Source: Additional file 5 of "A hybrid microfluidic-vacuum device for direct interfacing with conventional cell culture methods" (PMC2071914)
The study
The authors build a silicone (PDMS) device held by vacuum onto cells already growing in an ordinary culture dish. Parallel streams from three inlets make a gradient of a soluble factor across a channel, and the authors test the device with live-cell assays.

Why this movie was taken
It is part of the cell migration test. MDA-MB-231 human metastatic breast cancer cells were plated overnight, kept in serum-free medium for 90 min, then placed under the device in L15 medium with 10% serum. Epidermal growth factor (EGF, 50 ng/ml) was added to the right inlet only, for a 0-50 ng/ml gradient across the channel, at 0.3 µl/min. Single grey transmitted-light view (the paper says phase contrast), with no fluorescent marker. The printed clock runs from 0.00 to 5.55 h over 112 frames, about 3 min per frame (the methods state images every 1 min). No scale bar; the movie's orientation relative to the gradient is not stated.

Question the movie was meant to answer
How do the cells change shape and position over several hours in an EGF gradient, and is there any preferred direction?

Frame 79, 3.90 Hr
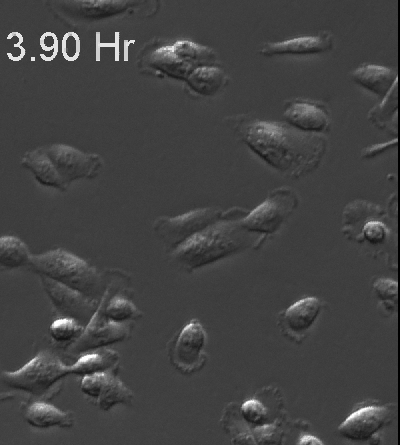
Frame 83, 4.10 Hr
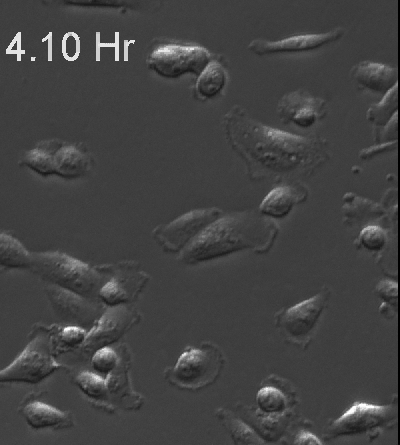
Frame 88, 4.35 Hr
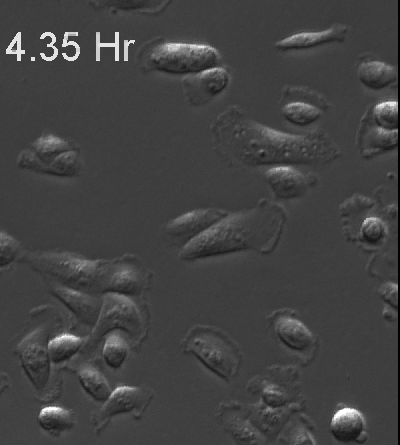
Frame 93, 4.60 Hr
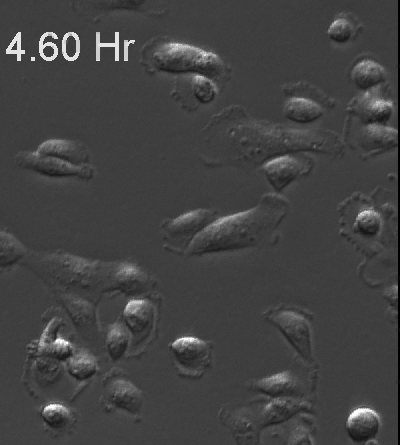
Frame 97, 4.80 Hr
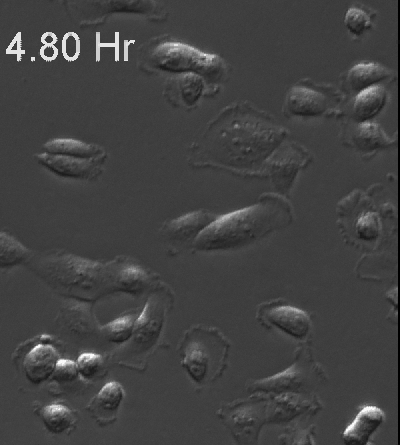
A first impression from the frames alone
A lamella circles the cell rim instead of settling as a front. Seen: between 3.75 and 4.80 h the lamella passes round a nearly stationary body in one sense, with about 40 min between matching orientations. At 2.60-2.95 h the flat edge and lamella of the same cell turned the other way. A second cell swings its lamella by more than 90 degrees at 5.10-5.35 h. Known: Rho/Rac activity waves between front and rear are reported in this line (PMC7380942). Inference: a wave of actin growth may run round the rim when no lasting rear forms, so the cell protrudes continually but does not travel. Reversal of sense would argue against a fixed handedness.

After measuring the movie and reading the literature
A cancer cell's front circles its own rim
In one breast cancer cell the spreading front and the shrinking back edge swept together round the cell about twice in 75 minutes, after a part-turn the other way, so the cell moved in tight loops and hardly travelled.

Two things could not be tested: the molecular cause, since the movie has no marker, and repetition, since the paper's other movies show other cells. Front-versus-rear leadership was tested and left undecided.

What is seen is clear. In one isolated MDA-MB-231 cell, followed at every frame from 3.60 to 4.85 h, the thin lamella passes right, up, left, down and right again, twice. The direction of area gain turns 773 degrees counter-clockwise, with 23 of 24 steps of one sign, and the outline's centre runs a small orbit every 35 minutes or so with almost no net travel. Four outline settings agree. The same code finds no sustained turn in three other cells, so full turns occur in 1 of 4 measured. Those three are weak controls, with looser outlines and much quieter rims.

Earlier the same cell turned clockwise through about 215 degrees, then became two-ended. So its handedness is not fixed. A cell below the nearby cluster swings its lamella about 145 degrees clockwise (by eye); its outline measurement is unreliable.

The best reading is that the polarity axis turns: a retracting sector and a protruding sector circle together, nearly opposite each other. Retraction is narrower and faster, and in the clockwise bout it is the more regular. But in the main bout protrusion turns as regularly, no lead or lag shows, and the speed difference shrinks from 6.3 against 3.6 to 4.3 against 3.6 pixels per frame when the cell is growing. In 8 of 25 steps there were two retracting arcs. A rear-led or front-led wave therefore remains open. Rigid spinning is unlikely, since a vesicle lags the lamella (by eye). 'Nearly stationary' should read 'orbiting', radius about 5 micrometres.

The source paper does not describe this in the passages read, but Figure 3A tracks this cell as number 9 and its yellow track is a knot of loops.

The event is of a known kind: PMC3914813 cites a lamellipodium travelling round a Drosophila cell after PAK3 depletion, and PMC5705165 models rotating cells. What is left is a new instance, with period and reversal, in one cancer cell.

Each change of sense coincided with a neighbour touching or letting go, three coincidences in one cell. One-minute imaging of many isolated cells with myosin and Rho reporters, with and without an EGF gradient, would decide.

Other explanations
1. Protrusion-led Rac/actin wave round the rim (first reader): about 0.3 as driver; not excluded. For: perimeter-travelling protrusions are known (PMC3914813); RhoA/Rac1 waves occur in this line between front and rear (PMC7380942). Against: in the clockwise bout the protruding sector moves irregularly (3:6 to 4:5 signs).
2. Rigid rotation of the cell, e.g. by flow: under 0.05. A vesicle (frames 84-89) turns about 50 deg round the nuclear spots while the lamella swings about 150 deg (read by eye). The cell reverses sense and changes shape.
3. Independent random protrusions: under 0.03. A sign-shuffled null gives 564 deg at its 99.9th percentile v 773, but that null ignores natural persistence. Three other cells: 11:17, 8:8 and 20:18 steps, handedness 0.22, -0.37, 0.16 v -0.91. These are weak controls: looser outlines and much less rim motion (7-10% of rim retracting v 33%).
4. EGF pinning or neighbour contact sets the turn: suggestive only, untested.
5. Drift, focus or splicing: under 0.02; structure followed at every frame with no repeated frame. The drift estimate itself failed, so drift was judged by eye from neighbours.

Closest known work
Nearest: PMC3914813 (opened, a check, keyword passages). It states that protrusions travel along the perimeter, that lateral waves run round spreading cells, and that a lamellipodium travels round a circular Drosophila cell after PAK3 depletion. Same: a lamellipodium circling the rim. What is left as new: an instance in a human breast cancer cell without knockdown (though in EGF and serum), with a measured period near 35 min and a reversal of sense in the same cell.
Others:
- PMC5705165 (opened): model with rotational and circular states from rear contraction; says keratocytes often start turning. Theory, no cancer cell.
- PMC7380942 (opened): RhoA/Rac1 waves in MDA-MB-231; passages read do not describe a wave circling the rim.
- PMC7929972 (opened): spiral GTPase/actin waves in model cells.
- PMC6799977 (opened): travelling-wave model with a turning instability.
- PMC6705860 (opened): microglia ruffles biasing turns, periods 6 s and 2 min.
- PMC3305346 (opened; no keyword match): Dictyostelium curvature waves, from the abstract.
- PMC5436877 (opened): melanoma lamellipodia persistent, random or oscillatory.
- PMC4289068 (abstract only): spiral dorsal ruffles on disc-like fibroblasts.
Searching was limited to open papers by title and abstract.

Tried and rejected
- 'Retraction leads, protrusion follows': tested in a check and not established; protrusion turns equally regularly in the main bout and the speed difference shrinks in growing steps. Kept only as a possibility.
- Strict outline threshold lost the lamella and merged neighbours; replaced.
- Lamella angle from a thickness-weighted centroid was biased by relief shading; replaced by gained/lost area.
- Phase-correlation drift failed.
- Turning in other cells: none sustained. The round right-edge cell keeps a fringe on several sides.
- Broadest lamella toward the EGF side (frames 75, 86, 98): about two turns only, not tested.
- S1 as control: unsuitable.

